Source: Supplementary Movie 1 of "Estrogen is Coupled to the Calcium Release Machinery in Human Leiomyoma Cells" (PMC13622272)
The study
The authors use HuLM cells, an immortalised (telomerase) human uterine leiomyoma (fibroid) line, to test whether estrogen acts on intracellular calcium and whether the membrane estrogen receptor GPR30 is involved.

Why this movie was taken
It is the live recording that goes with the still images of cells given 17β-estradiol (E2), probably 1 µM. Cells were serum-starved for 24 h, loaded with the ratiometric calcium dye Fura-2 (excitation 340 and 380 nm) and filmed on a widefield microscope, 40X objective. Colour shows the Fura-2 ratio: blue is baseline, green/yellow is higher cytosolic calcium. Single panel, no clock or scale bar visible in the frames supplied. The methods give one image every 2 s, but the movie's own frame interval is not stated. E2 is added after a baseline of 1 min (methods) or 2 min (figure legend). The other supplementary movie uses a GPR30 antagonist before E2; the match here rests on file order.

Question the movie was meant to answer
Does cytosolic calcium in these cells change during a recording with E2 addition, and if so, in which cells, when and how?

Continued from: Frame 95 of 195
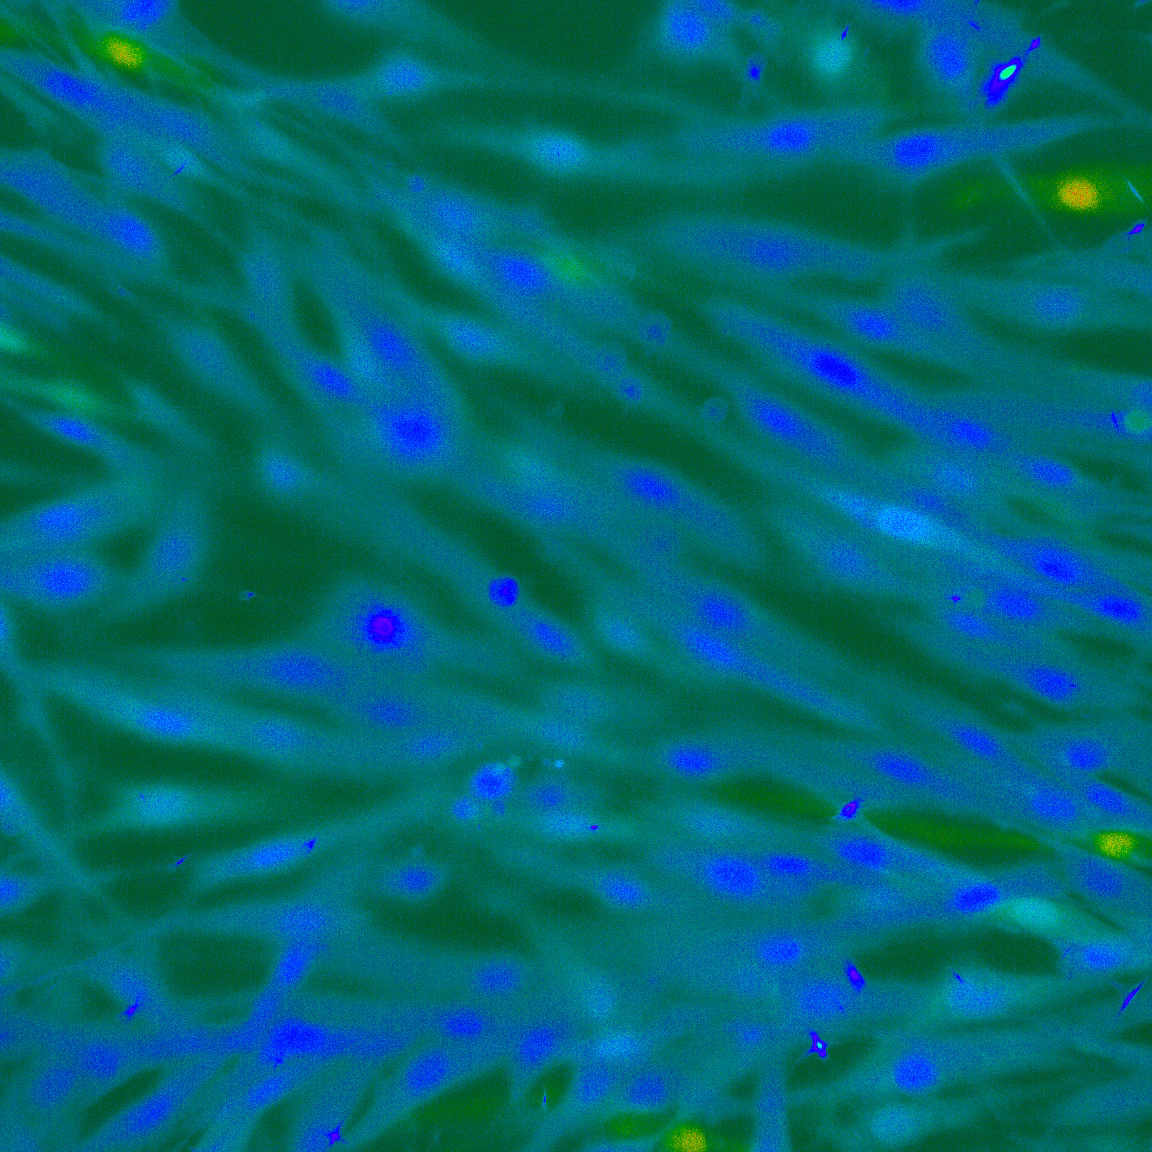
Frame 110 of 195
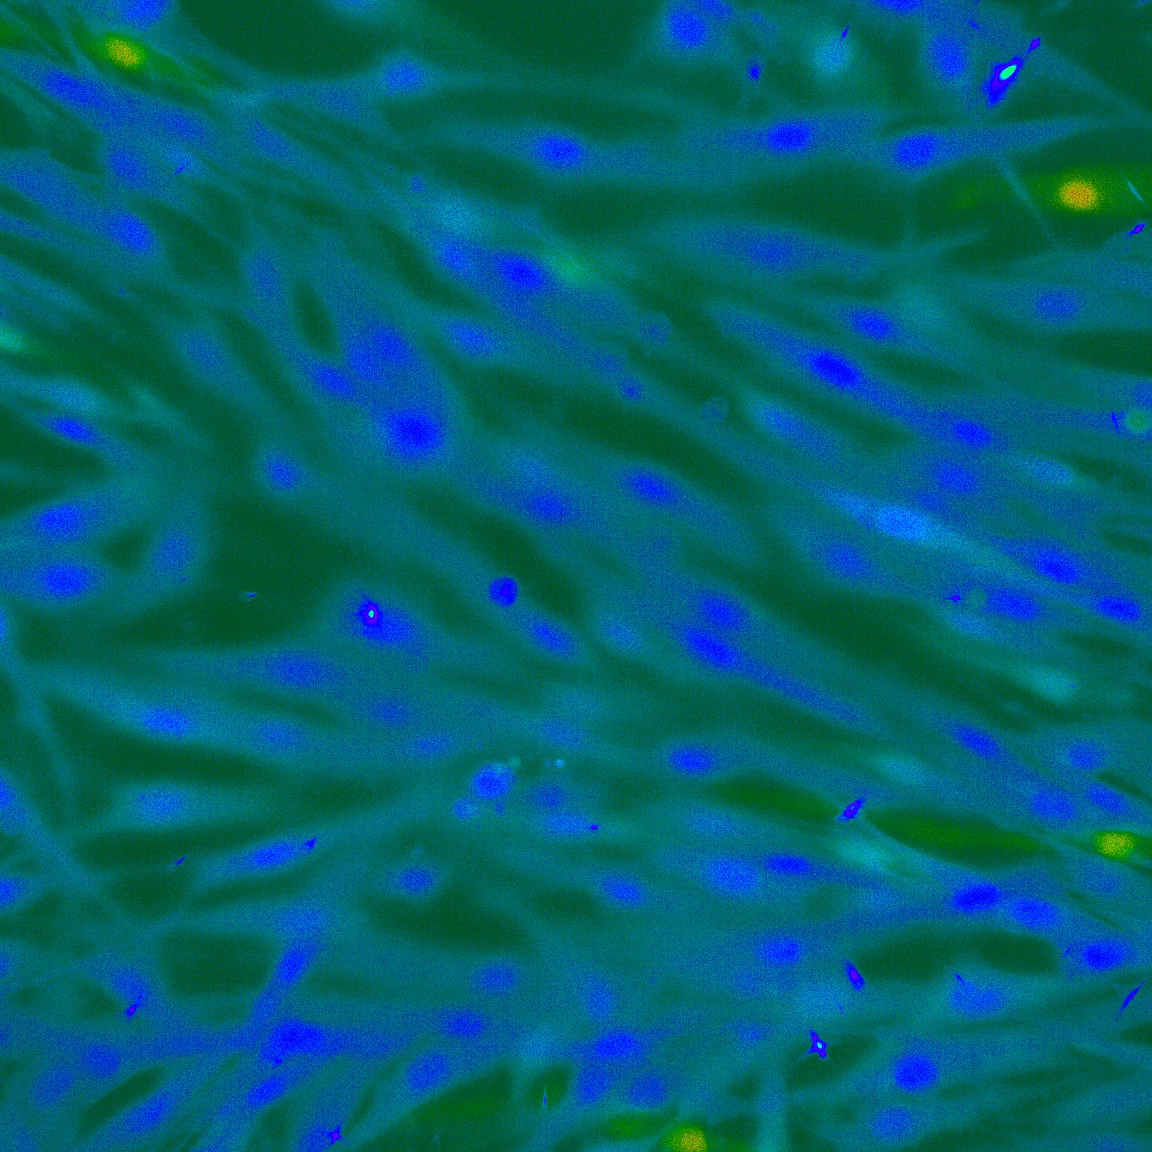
The fibroid sheet is close to rest again and continues its single-cell calcium firing, with the typical nucleus only about a twentieth of its first rise above the starting level by the end. A group of neighbours below the dim spindle areas on the right shows complete transients. The cell that had just started rising peaks about two frames later and is back to a low nucleus by the end. A second cell, on the far side of a still-resting cell, jumps and peaks at about frame 98. That intervening cell fires only around frames 103 to 105, as the second is already recovering, while another spindle cell between those two stays low throughout.

This out-of-order sequence argues against a wave passing cell to cell, although a weak shared influence remains possible. Each transient rises within a few frames and falls by half over roughly five to ten, as expected if regenerative release, probably through IP3 receptors, gives way to pump clearance.

Recovery still varies: a spindle cell above the dim areas declines slowly after its rise, perhaps from lingering release or entry. Elsewhere, the left-edge and upper-left cells return toward rest. The always-high cells barely change.

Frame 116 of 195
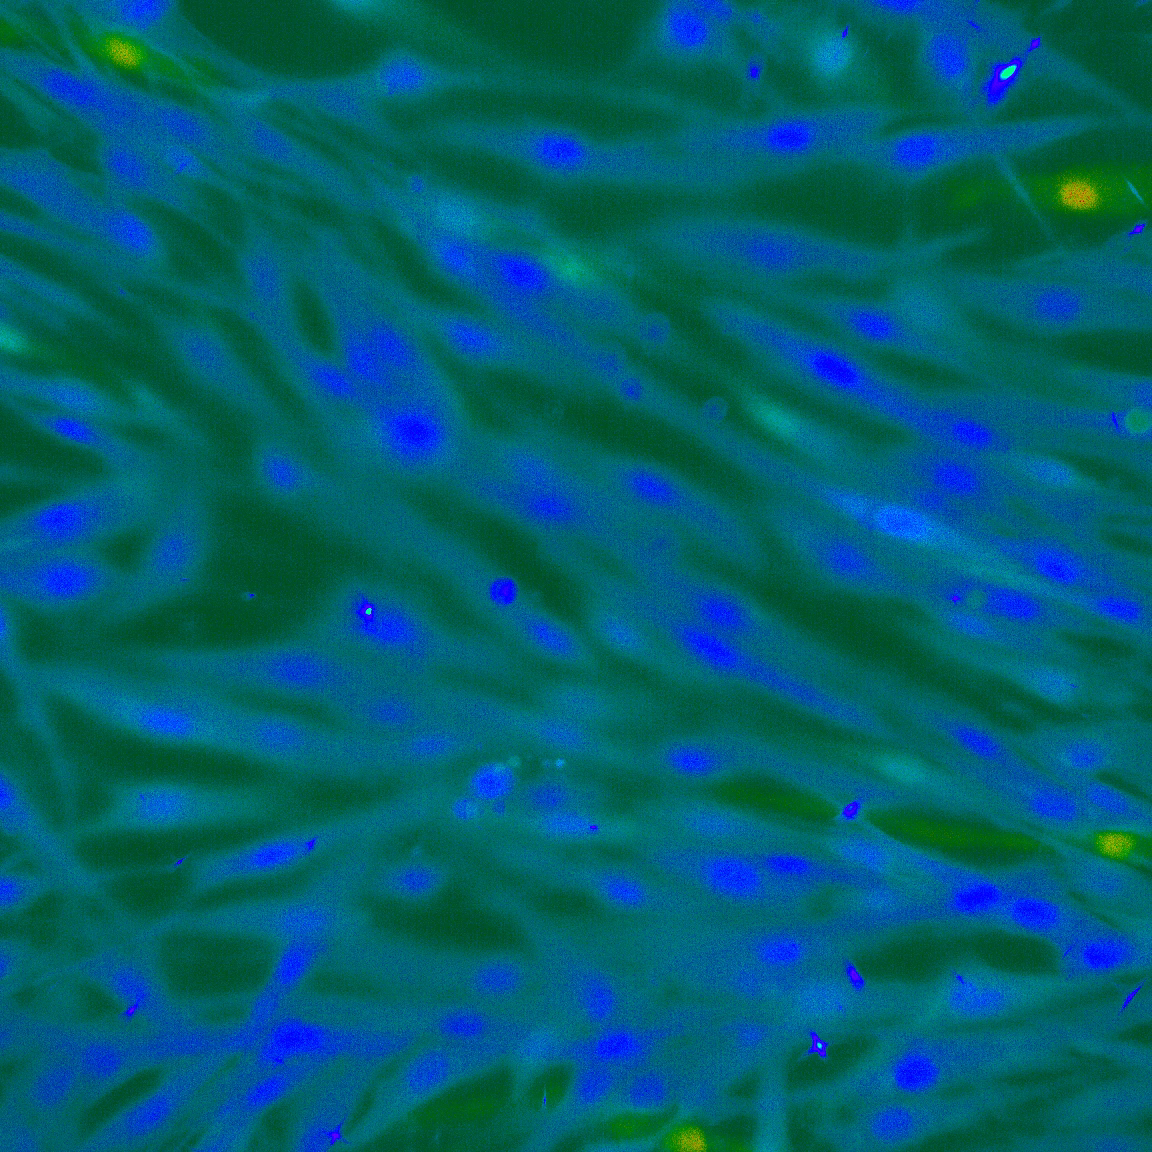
The fibroid sheet is now mostly clearing calcium, and only one cell clearly climbs into a new transient. That spindle cell, on the right side of the central bundle, is already edging up at the start, rises over about five frames to a peak near frame 115 and is still raised at the end. Its neighbours do not follow, which again fits independent firing.

Other raised cells recover at different speeds. The one just below the dim spindle areas on the right fades steadily, losing a little over half of what remained of its nuclear rise, and one above them also fades over the whole interval. Another cell close by stays raised throughout, so its release or entry probably still balances its pumps. Neighbours share the same bath, so these differences more likely reflect each cell's own pump capacity, store filling or IP3 level.

The bright spindle cell in the central bundle eases only slightly. Fewer new risers would suit waning IP3 signalling, but six frames are too few to show a trend. The always-high cells barely change.

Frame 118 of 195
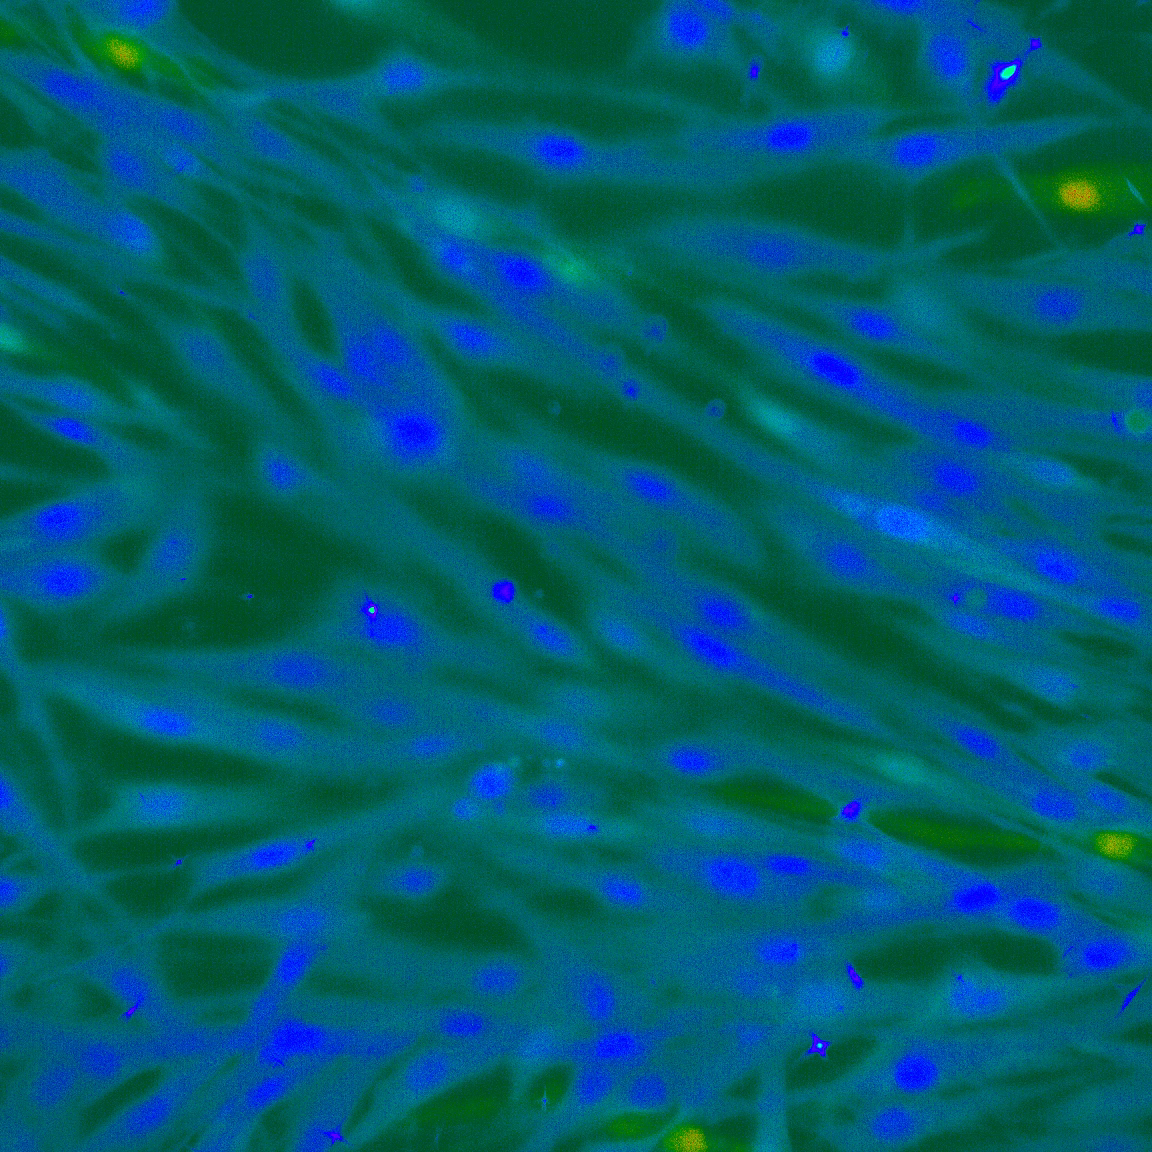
The fibroid sheet stays close to rest over these two frames, with no clear new calcium transient and no shared response. Most nuclei still read below their cytoplasm, so extrusion and uptake into the endoplasmic reticulum are keeping up with leak and any lingering release.

The spindle cell on the right of the central bundle, which had just fired, is past its peak: its nucleus has lost about a sixth of its rise, while the cell as a whole still stands out. Its release or entry is probably beginning to yield to the pumps, and its neighbours remain low.

One cell in the upper left reads slightly higher over its nucleus, possibly an early rise, but the change is too small to call without later frames. The sheet, soft since the shared rise, blurs at frame 117 and begins to return to focus at 118, which could mimic such faint changes. The always-high cells barely change.

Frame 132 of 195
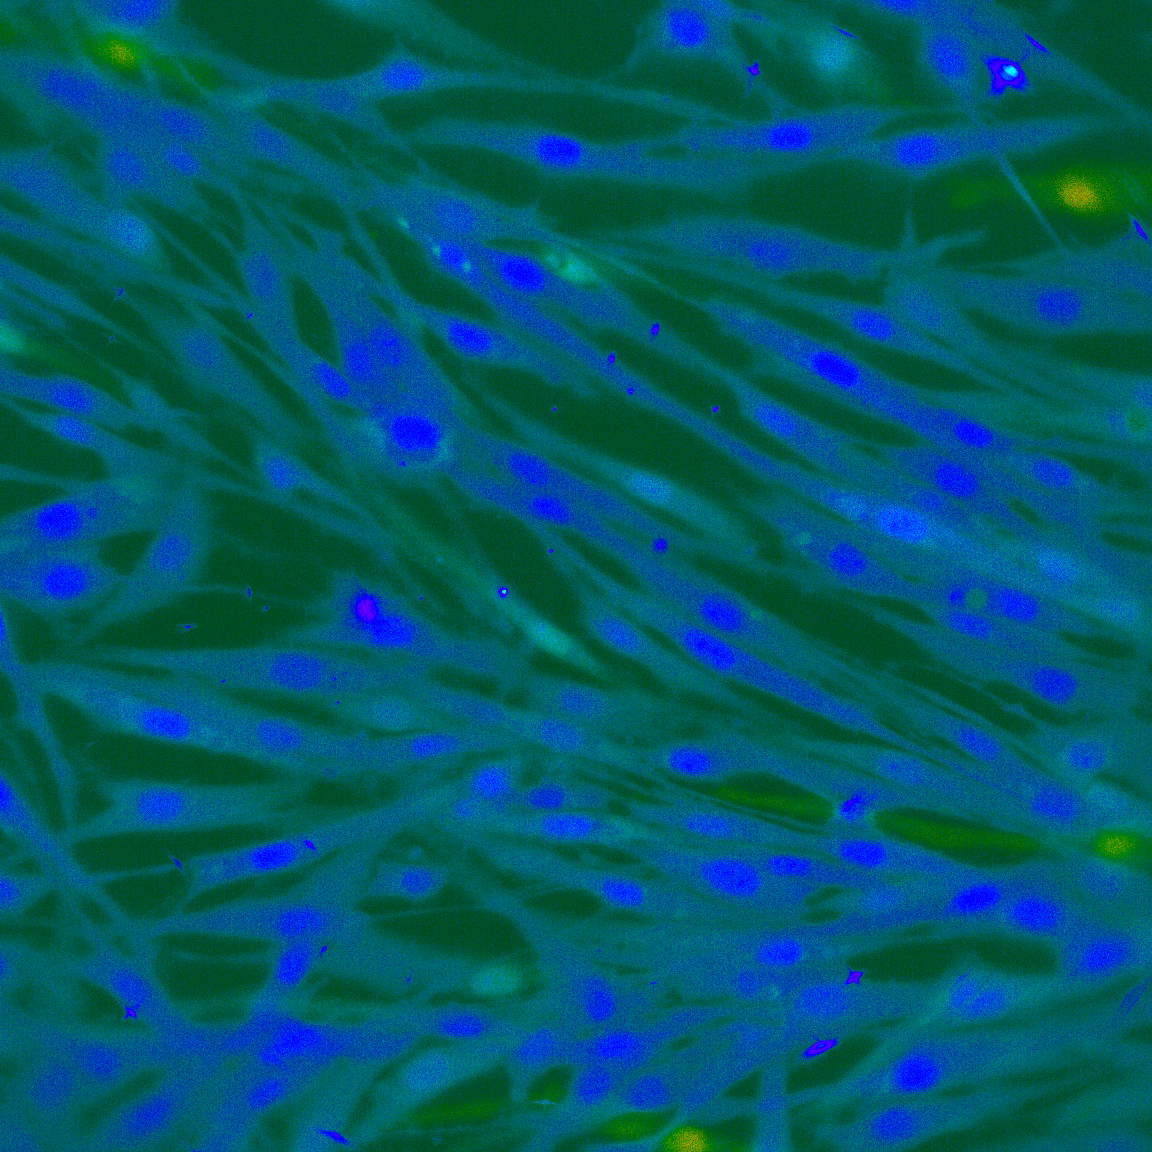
Single-cell calcium firing goes on over an otherwise resting sheet, so the drop in new risers noted earlier was a lull, not an end to the activity. A cell at the right of the central bundle fires: its nucleus starts rising by about frame 121, peaks near 125 to 126 and is about two-fifths of the way back by 132. A slender central spindle cell rises at about the same time, along its process as well as its nucleus, and is also still raised at the end. A nearby spindle cell climbs more gradually, and a lower-bundle cell fires only near the end. The upper-left cell that had edged up by 118 did rise, reaching a plateau near frame 123 and holding most of it.

Two raised cells, one close to the dim spindle areas on the right and one higher in the central bundle, clear over several frames. Differences in duration probably reflect release or entry set against each cell's pumps, while refilled stores would permit late firing.

The sheet is back in focus by about frame 121, and typical nuclei read within about a hundredth of their first rise of the starting level. The small drop in one always-high cell need not be calcium clearance.

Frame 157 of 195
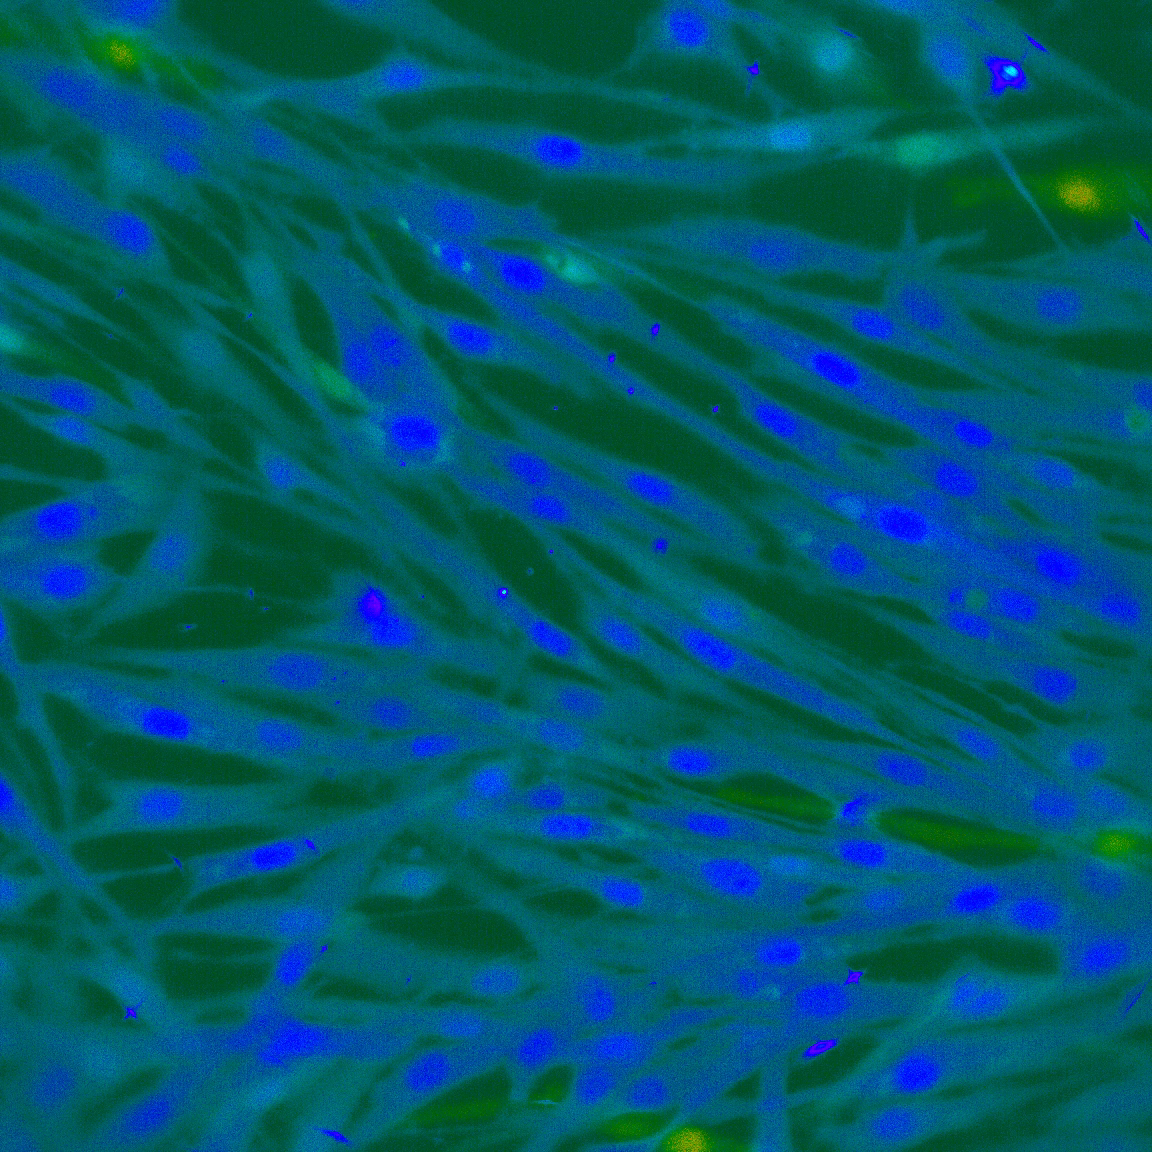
Single-cell calcium transients continue, and the cells are still firing from rest this late. Near the left edge, one cell peaks by frame 136 and is low again by the end. A cell farther into the left half rises around frame 140, when the first is still raised, then recovers. The lower-bundle cell that had begun to fire holds a plateau for roughly six frames before clearing. The slender central spindle cell mostly clears by about frame 140, while two neighbours beside the central bundle fade through most of the interval, probably because residual release or entry is balancing their pumps longer.

In the upper right, two end-to-end spindle cells fire in order: one begins a slow rise by about frame 145, its neighbour starts near 149 and overtakes it by 153, with a stronger rise in both nucleus and processes. The same two fired within a few frames of each other earlier, peaking near frames 62 and 68 in the opposite order. This repeat pairing softens the case for fully independent firing, since gap-junction or paracrine coupling could link them, though coincidence remains possible. The cells below them stay low, so no wider wave forms.

A left-half spindle cell fires abruptly after frame 153. Refilled stores or renewed entry would permit such late activity; it does not prove that estradiol is still driving it.

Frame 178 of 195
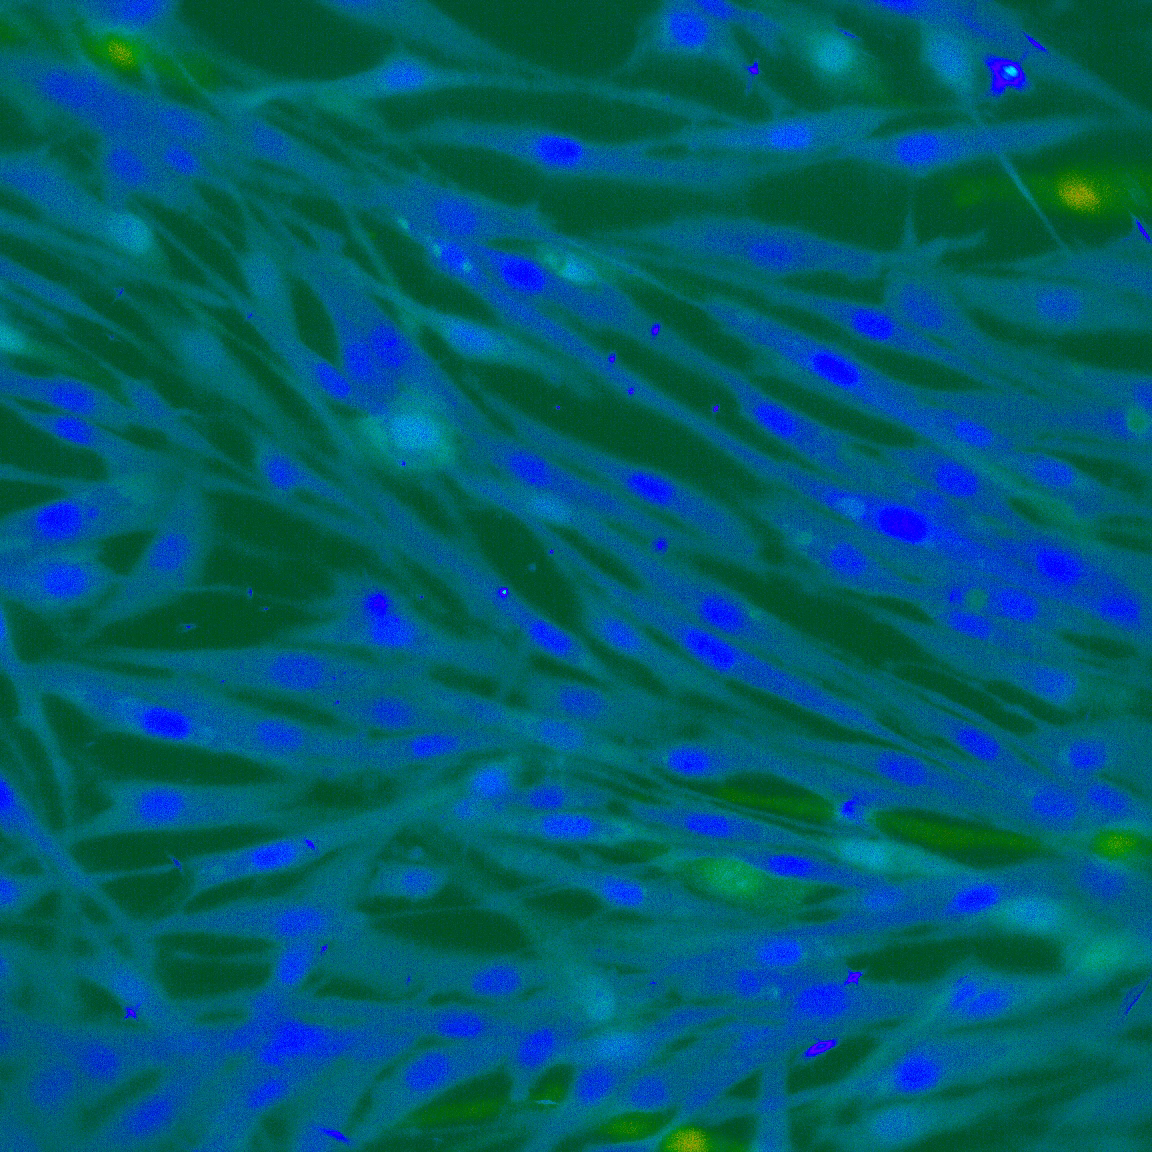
Calcium firing picks up toward the end of this interval, with a cluster of cells below the dim spindle areas on the right leaving rest within about seven frames. The cell bordering those areas leads: it starts by frame 171, its cytoplasm beside the nucleus rising up to about a frame ahead of the nucleus, both are high by 173, and it eases by 178. The lead is too short to show which way the signal travels, so it fits the process-first pattern seen earlier only weakly. A larger cell to its left begins by 175 and jumps at 176, while two to its right are raised by 178.

Two cells lying among them stay low, so this is not a simple wave through every neighbour. Their close timing still leaves room for selective gap-junction coupling or a paracrine signal such as ATP; coincidence is also possible.

A broad cell in the left half climbs from about frame 167, and lower-bundle cells also fire. The end-to-end pair and the left-half spindle cell have mostly or fully recovered, probably through pump clearance. The strongest always-high cells barely change.

